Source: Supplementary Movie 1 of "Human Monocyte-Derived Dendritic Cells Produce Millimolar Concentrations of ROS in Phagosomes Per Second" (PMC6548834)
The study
The authors use oxygen consumption measurements, fluorescent probes and microscopy to study production of reactive oxygen species (ROS) by the enzyme NOX2 in human dendritic cells, grown from blood monocytes of donors with IL-4 and GM-CSF, when they are given particles to phagocytose.

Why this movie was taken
It is a live-cell assay for ROS. Cells were incubated with nitrotetrazolium blue chloride (NBT, 12 µg/ml) and given zymosan (yeast cell wall particles, about 4 µm, five per cell) labelled with Alexa Fluor 633. Single panel: grey is bright-field (transmitted light) and magenta is the zymosan fluorescence. When NBT is oxidised it forms insoluble formazan, which is dark in bright-field. Wide-field epi-fluorescence microscope, 40x/0.85 objective. No inhibitor or genetic change is mentioned. The printed clock is minutes:seconds, from 00:00 to 26:20 over 317 frames, so about 5 s per frame if evenly spaced. No scale bar is visible in the frames supplied.

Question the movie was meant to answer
Is formazan deposited when a dendritic cell meets a zymosan particle, and if so, when and where?

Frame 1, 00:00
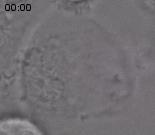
A dendritic cell, flattened on the substrate, is sampling its surroundings before it has visibly caught a particle. It is so thin that it gives little bright-field contrast: its margin is faint, organelles and vesicles crowd one side, and the other side is smoother. A rounder, more refractile body, probably another cell, lies beside it.

In work on phagocytes, zymosan β-glucan and other yeast wall components engage receptors such as Dectin-1, driving actin-based uptake and NOX2 activation. Cytosolic p47phox, p67phox, p40phox and Rac then join the membrane-bound gp91phox/p22phox core, which passes electrons from cytosolic NADPH to oxygen outside the cell or, topologically equivalent, inside the phagosome. The superoxide formed there *reduces* NBT (the background says "oxidised") to insoluble formazan, which stays close to where it forms. The assay therefore asks whether NOX2 fires at first contact, while the cup closes, or only after internalisation.

For now NOX2 output looks undetectable: no dark deposit outlines a particle, and no sharply defined zymosan is present. A weak diffuse zymosan signal over the smoother side may come from a particle above the focal plane, or from background. The few small dark specks are probably granules or edge structures, and serve as the baseline for later darkening.

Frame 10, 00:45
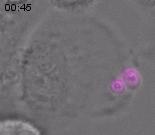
The dendritic cell has now met its target: two zymosan particles, stuck together, settle out of the medium onto its organelle-poor margin. Their fluorescence condenses from a broad haze at 00:10–00:20 into two sharp discs by 00:30, supporting the out-of-focus particle reading of the earlier diffuse signal.

By 00:40 the pair has turned, and its smaller member has moved about one particle diameter over the cell; it then slows sharply. At roughly 0.4 µm/s, that shift is probably too fast for actin retrograde flow, so settling or rolling explains it better. The slowing fits capture by surface receptors such as Dectin-1, but binding is not proven and no cup is resolved.

NOX2 output is still undetectable: the particles' darker centres and rims look optical, with no accumulating formazan. Contact alone has therefore not yet given visible deposit, though seconds may be too short for oxidase assembly. One baseline speck wandered and vanished, so it was probably free debris rather than an edge structure.

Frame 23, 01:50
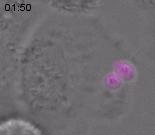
The dendritic cell now seems to take firmer hold of the zymosan pair. Until about 01:05 the doublet still swivels and swings outward toward the cell edge by over half a particle diameter, then returns. The slowing at 00:45 was therefore not firm capture; at most, it was a loose or single-point tether.

From about 01:20 the pair keeps nearly one orientation and creeps inward, roughly 1–2 µm in 30 s. That pace is compatible with receptors coupling the particles to retrograde actin flow, as described in other phagocytes, though the cell shifting beneath them could do the same. Over the same period the nearby margin loses its smooth arc and dark streaks shift beneath the pair, probably lamellar folds or ruffles. No closed cup is resolved, so uptake remains unproven.

NOX2 output is still undetectable: the smudge beside the smaller particle was there before the pair steadied, and the softer discs suggest a change of focus. Over a minute of contact has produced no clear formazan.

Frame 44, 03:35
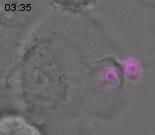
The dendritic cell now appears to engage the two zymosan particles separately, raising what is probably an actin-driven membrane fold between them. Until about 02:40 the doublet creeps inward by less than 1 µm, then stalls and swivels, so the earlier retrograde transport was at best brief. By 03:20 a curved ridge crosses the particles' junction. Fifteen seconds later it arcs around the outward side of the smaller particle and trails toward the cell body. The smaller particle hardly moves while the larger shifts outward, widening their spacing by roughly 1.5 µm. A ruffle or one wall of a phagocytic cup could wedge them apart, although the larger particle could also have lost adhesion. Complete enclosure is not visible.

NOX2 output remains unproven. The ridge's rapid appearance, sweeping shape and bright border fit a refractile fold better than formazan, but early deposit along it cannot be excluded; persistent darkening hugging a particle would be stronger evidence.

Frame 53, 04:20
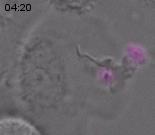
The dendritic cell is now ruffling vigorously around the smaller zymosan, with a dorsal fold spreading from it toward the cell body. By 03:50 the single ridge has thickened and broken into several ragged folds, and by 04:20 its inner end has lengthened by roughly 5 µm. About 0.1 µm/s suits Rac/Arp2/3-driven actin ruffling, as described in other phagocytes, although receptor signalling is not visible here.

The smaller particle creeps inward by under 1 µm, so it is probably held. The larger drifts about 3 µm outward and blurs from 04:00, suggesting that it is rising off the cell or being lifted. At 04:20 a ragged sheet reaches its near side, perhaps a new attempt at capture or a remaining tether. No closed cup is evident.

The dark arc outside the smaller particle fades by 04:20. Insoluble formazan should persist, so this favours folded membrane over NOX2 product. That particle's centre looks darker, but a focus shift could explain it; persistence will be the test.

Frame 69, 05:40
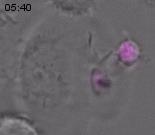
The dendritic cell probably starts its NOX2 output at the smaller zymosan in a burst of about one minute. The dark centre flagged at 04:20 has passed the persistence test: its absorbance has been climbing almost steadily since then, doubles by about 04:45 and roughly triples by 05:20. It then levels off, as a patch about 2.5 µm long extending to the particle's outward side. Darkening that grows while staying with the particle fits formazan made where the oxidase has assembled, about four to five minutes after contact. The particle's fluorescence falls to less than half of its 03:30 level and stays low when the larger particle comes back into focus, so absorption by formazan or oxidant damage to the dye is likelier than defocus alone. A dark arc develops on its cell-body side from about 05:10; it could be more deposit or the edge of a cup or phagosome, so closure remains unproven.

Meanwhile the dorsal fold breaks up and shrinks to thin remnants, as though local actin protrusion is subsiding. The larger particle first slips another 1.5 µm or so outward, until it and its partner are about 11 µm apart at 04:45–05:00. It then returns about 3 µm by 05:40, with a ragged membrane sheet spanning to it. This favours tethering and recapture over the detachment suggested earlier. Its dark rim still looks refractile, without convincing formazan.

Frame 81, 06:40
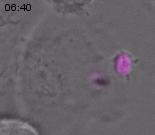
The dendritic cell keeps its NOX2 product at the smaller zymosan while its surface folds subside and the larger particle is drawn in. The arc on the smaller particle's cell-body side disappears between 05:50 and 06:00, so, as it did not persist, it was probably a cup or membrane edge, not formazan. The dark patch stays on the outward side and becomes slightly more compact with no further growth, which strengthens the formazan reading and suggests that the first burst of deposition is over. The deposit is lopsided, perhaps because active oxidase is concentrated in one membrane patch or because formazan collects there. Whether the cup has closed is still unclear.

The membrane strand reaching the larger particle fades from about 06:10. That particle then turns and shifts about 1.5–2 µm in 10 s after 06:20, ending nearly 3 µm nearer its partner. The strand may have retracted, but most movement follows its fading, so hidden adhesions or relaxation of the membrane could be responsible. Short projections beside this particle may be filopodia or retraction fibres. Its rim shows no convincing formazan.

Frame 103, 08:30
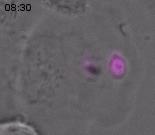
The dendritic cell now has its margin spread beyond the larger zymosan while it carries both particles inward. From about 07:35 a smooth lamellar edge becomes visible outside that particle, extending along from the neighbouring margin, and by 08:30 it runs roughly 4 µm beyond the particle. The short projections there vanish by 07:15, and a small curled fold rises on the margin nearby by 08:20. Focus may sharpen this edge, and the particle could still sit on top, so uptake remains unproven.

The smaller particle travels about 3–3.5 µm inward and sideways, including a step of roughly 1 µm between 07:55 and 08:10. The larger creeps only about 1.5 µm. Their different paths, with the organelle region and the opposite cell edge almost still, argue against simple cell drift. Actin flow, or motors pulling a closed phagosome, could be responsible.

The NOX2 product moves with the smaller particle, strengthening the view that formazan is attached to it or shares its compartment. The deposit does not grow, so output may have slowed, or further deposition may be hard to see. The larger particle's dark rim and centre still look optical, without convincing formazan.

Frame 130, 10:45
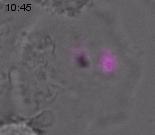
The dendritic cell now carries both zymosan particles inward at a similar pace while its margin stays where it was. The smaller moves about 3 µm and the larger about 2–2.5 µm in 135 s, with their spacing almost unchanged. Because both the opposite edge and the margin beyond the particles barely move, retrograde actin flow or transport of phagosomes fits better than whole-cell drift. By 10:45 the larger particle lies roughly 6 µm inside the margin, a gap widened by the particle's own travel and not by further spreading; complete enclosure remains unresolved.

The NOX2 product at the smaller particle darkens by about a fifth between 08:30 and 09:15 and then holds, while the patch keeps its length and its long axis turns by roughly 35°. Some further formazan deposition is plausible, though rotation or focus could also deepen the dark signal. Deposit turning while it travels suggests that it is fixed to the particle or the membrane around it.

The larger particle's dark rim fades by 10:45, which supports an optical origin, since formazan should persist; detectable NOX2 output is still restricted to one particle. Membrane ruffling goes on away from the particles: a long dark fold lies along the margin beside another adjoining cell from about 09:05 to 10:20 and then fades, and the rounded neighbour raises folds near its junction from about 10:00.

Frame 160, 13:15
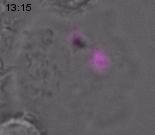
The dendritic cell is now moving its two zymosan particles along separate paths. The smaller travels roughly 4 µm at a fairly even pace, slightly inward until about 11:35 and then along the organelle region rather than into it. The larger creeps about 2 µm inward, mostly after 12:25. Their spacing hardly changes, but the line between them swings by about 35°, while the formazan patch turns perhaps 20° the opposite way. The pair is therefore not rotating as one body. Independent phagosome transport on microtubules would explain this, though regional actin flow is also possible; complete enclosure remains unproven.

The NOX2 product stays compact on one side of the smaller particle, without clear growth. Oxidase activity there may have slowed, or further deposit may be hard to see. The larger particle still shows no convincing formazan some 12 minutes after first contact, so contact and transport have not sufficed for detectable output.

The folds at the neighbouring cell's junction largely subside by 12:00, and membrane loops appear along the dendritic cell's opposite margin, suggesting local ruffling there, possibly by another cell.

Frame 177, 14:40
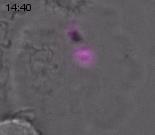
The dendritic cell is now drawing the larger zymosan inward at a steady pace, about 3.5 µm in 85 s, while the smaller moves only about 1.5 µm and nearly pauses from 14:00 to 14:25. This reverses the previous interval's speeds and narrows their spacing by roughly 1–1.5 µm, supporting independent movement. About 0.04 µm/s fits retrograde actin flow, or slow net phagosome transport on microtubules; closure of either phagosome still cannot be judged.

The NOX2 product stays compact on the smaller particle, on the side facing its partner. It looks slightly darker at 14:40, but that single change could be focus. The approaching larger particle remains brightly fluorescent without convincing formazan, so sharing the same cytoplasm has not yet brought detectable output to it.

Sinuous dark lines like those already present over the organelle region at about 10:45–11:15 are prominent again from 13:45 and change shape within about 15 s. They are probably dorsal membrane folds rather than formazan, which should persist. The neighbouring cell raises folds near its junction again by 14:25.

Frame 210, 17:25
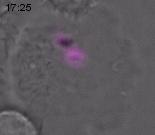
The dendritic cell is gathering both zymosan particles at the edge of its organelle region, and their transport is slowing. Each moves only about 2–2.5 µm in 165 s, the larger at roughly a third of its previous pace. Their spacing narrows gradually by about 1–1.5 µm through the interval and is still closing at 17:25. Neighbouring phagosomes could be converging on the cell centre along microtubules, but particles carried on the surface by actin flow are not excluded.

The smaller zymosan turns as it travels. From 15:10 to 17:00 its formazan patch swings by about 40°, while the line joining the particles turns only about 10°. The remaining zymosan fluorescence swings round with the patch, strengthening the view that NOX2 product is fixed to the particle or its enclosing membrane. The deposit shows no clear growth, so new output is small or hard to detect. Even this close, the larger particle has no convincing formazan, so the detectable product remains local.

The rounded neighbour's folds disappear by 15:35.

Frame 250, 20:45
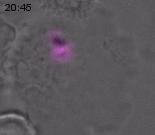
The dendritic cell is packing its two zymosan particles together beside the organelle region, so the slowing at 17:25 was temporary for the larger one. That particle advances roughly 1.5 µm by 18:00, at about its earlier 0.04 µm/s, then creeps, covering about 3 µm in all against 1.5 µm for the smaller. Their spacing narrows by about 1.5 µm in two steps, before 18:00 and between about 19:10 and 20:00, until they nearly touch. Convergence of separate phagosomes along microtubules would do this; phagosome fusion or a shared compartment is possible, but no phagosome membrane is resolved. The cell edge ahead of the particles also moves about 1 µm in the same direction, so part of their travel may be the cell's own.

The formazan patch turns by about 15°, mostly before 18:30, with the smaller particle's remaining fluorescence still beside it. It does not clearly grow, and even its near-contact partner gains no convincing deposit, so NOX2 product stays local. A small dark speck in the organelle region persists from about 19:25, but a granule is likelier than formazan.

Sinuous dorsal folds and small loops near the opposite margin keep changing shape, indicating continued membrane ruffling away from the particles.

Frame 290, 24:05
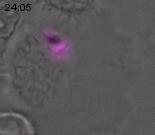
The dendritic cell has nearly finished gathering its zymosan: each particle creeps only about 1 µm in 200 s, and their spacing barely changes. The smaller one slides part of the way around the larger, swinging the line between them by roughly 20°. The formazan patch and the smaller particle's remaining fluorescence turn by only about 5° over the same time. The pair is therefore not rotating as one rigid body, which fits separate phagosomes or separately anchored particles lying against each other. No enclosing membrane is resolved, so a single shared compartment with loose contents cannot be excluded.

The NOX2 product does not spread and darkens by no more than about a tenth, which a small focus change could explain. Its near-contact partner gains no convincing deposit some 23 minutes after first contact. This keeps detectable output confined to one particle. The small organelle-region speck is lost after about 22:00, favouring a mobile or defocused granule over formazan.

The dendritic cell's surface stays active: sinuous folds reshape over the organelle region, and small curled folds come and go beyond the particles between about 20:55 and 23:15, probably through continued ruffling.

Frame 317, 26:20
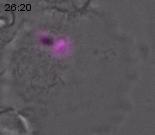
The dendritic cell keeps rearranging its two zymosan particles beside the organelle region without carrying them much deeper. The formazan-bearing particle shifts roughly 1.5 µm, mostly by 25:25, while the larger moves only about 0.5 µm. The line joining them swings by about 30°, but the formazan patch ends within about 5° of its starting orientation. Their spacing widens by up to 1 µm and a narrow gap reappears by 26:20. The particles can thus move apart and past each other without rotating together, which strengthens the case for separate phagosomes or separately anchored particles, though no enclosing membrane is resolved.

The NOX2 product stays compact, neither growing nor spreading. In this cell, formazan appeared about four to five minutes after contact, on one side of one particle, then travelled with it. The larger particle shows no convincing deposit after almost 26 minutes, so contact did not guarantee detectable output. Uncertain closure leaves open whether NOX2 fired in a cup or a sealed phagosome.

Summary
A dendritic cell catches zymosan with surface receptors and actin-driven folds. Other work shows that NOX2 then assembles on the engaged membrane and passes electrons from NADPH to oxygen, making superoxide; in human monocyte-derived dendritic cells its membrane core first reaches the phagosome from the plasma membrane as the phagosome forms [PMC5399780]. Superoxide reduces NBT to insoluble formazan, which marks roughly where it formed.

Here two zymosan particles settled on the thin margin by 00:30–00:45 and were held only loosely at first. From about 03:20 to 04:20 the cell raised vigorous folds, probably actin ruffles, around the smaller particle, while the larger drifted outward until about 04:45. A dark spot at the smaller particle deepened and spread from about 04:20 to 05:20, as expected of formazan, then levelled off. The folds subsided and the larger particle was drawn back. Between about 06:40 and 20:45 the cell moved both inward, partly independently, to the edge of its organelle region, and the smaller later slid part of the way around the larger. The deposit travelled and turned with its particle; it darkened by about a fifth around 08:30–09:15 and only slightly later, changes that focus could explain. The larger particle never gained a convincing deposit.

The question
Partly. Formazan is very probably deposited, but at only one of two particles. It begins at about 04:20, nearly four minutes after contact, and most of it is present by 05:20. It forms on one side of the smaller particle, near the cell margin, before most of the inward transport. The 08:30, 17:25 and 26:20 frames show it persisting there while the larger particle stays brightly fluorescent without it. First contact therefore gave no immediate visible deposit, and nothing shows whether it began in an open cup or a sealed phagosome, because no enclosing membrane is resolved. This is one cell with no inhibitor, so the movie alone cannot assign the product to NOX2.

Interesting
1. One cell treated two particles differently. Only the one surrounded by the first folds gained formazan, although a ragged membrane sheet later reached the other, so local engagement or sealing may gate NOX2. The difference is clear; the cause is a guess. Imaging tagged p47phox or p40phox with actin and an outside-accessibility stain across many particle pairs would test it.

2. The deposit stayed lopsided and turned with the particle's remaining fluorescence, even when the line joining the two particles turned differently. It may be fixed to the zymosan or its membrane, reflecting patchy oxidase or local precipitation. I am fairly confident of the attachment, not of its cause. Correlative electron microscopy with gp91phox labelling could separate these. That particle's fluorescence fell by more than half and stayed low when its partner's recovered, so absorption by formazan or dye damage is likelier than defocus alone; omitting NBT would help.

3. Most of the visible deposit appeared within about one minute. NOX2 may have shut down, or a sealed phagosome may have run out of NBT. Replacement of oxidised NOX2 from lysosomes sustains ROS production in these cells [PMC5399780], which leans toward used-up NBT, but confidence is low, since saturated darkening could hide growth. An oxidant-sensing dye coupled to the zymosan, with timed NOX2 inhibition, would distinguish these.

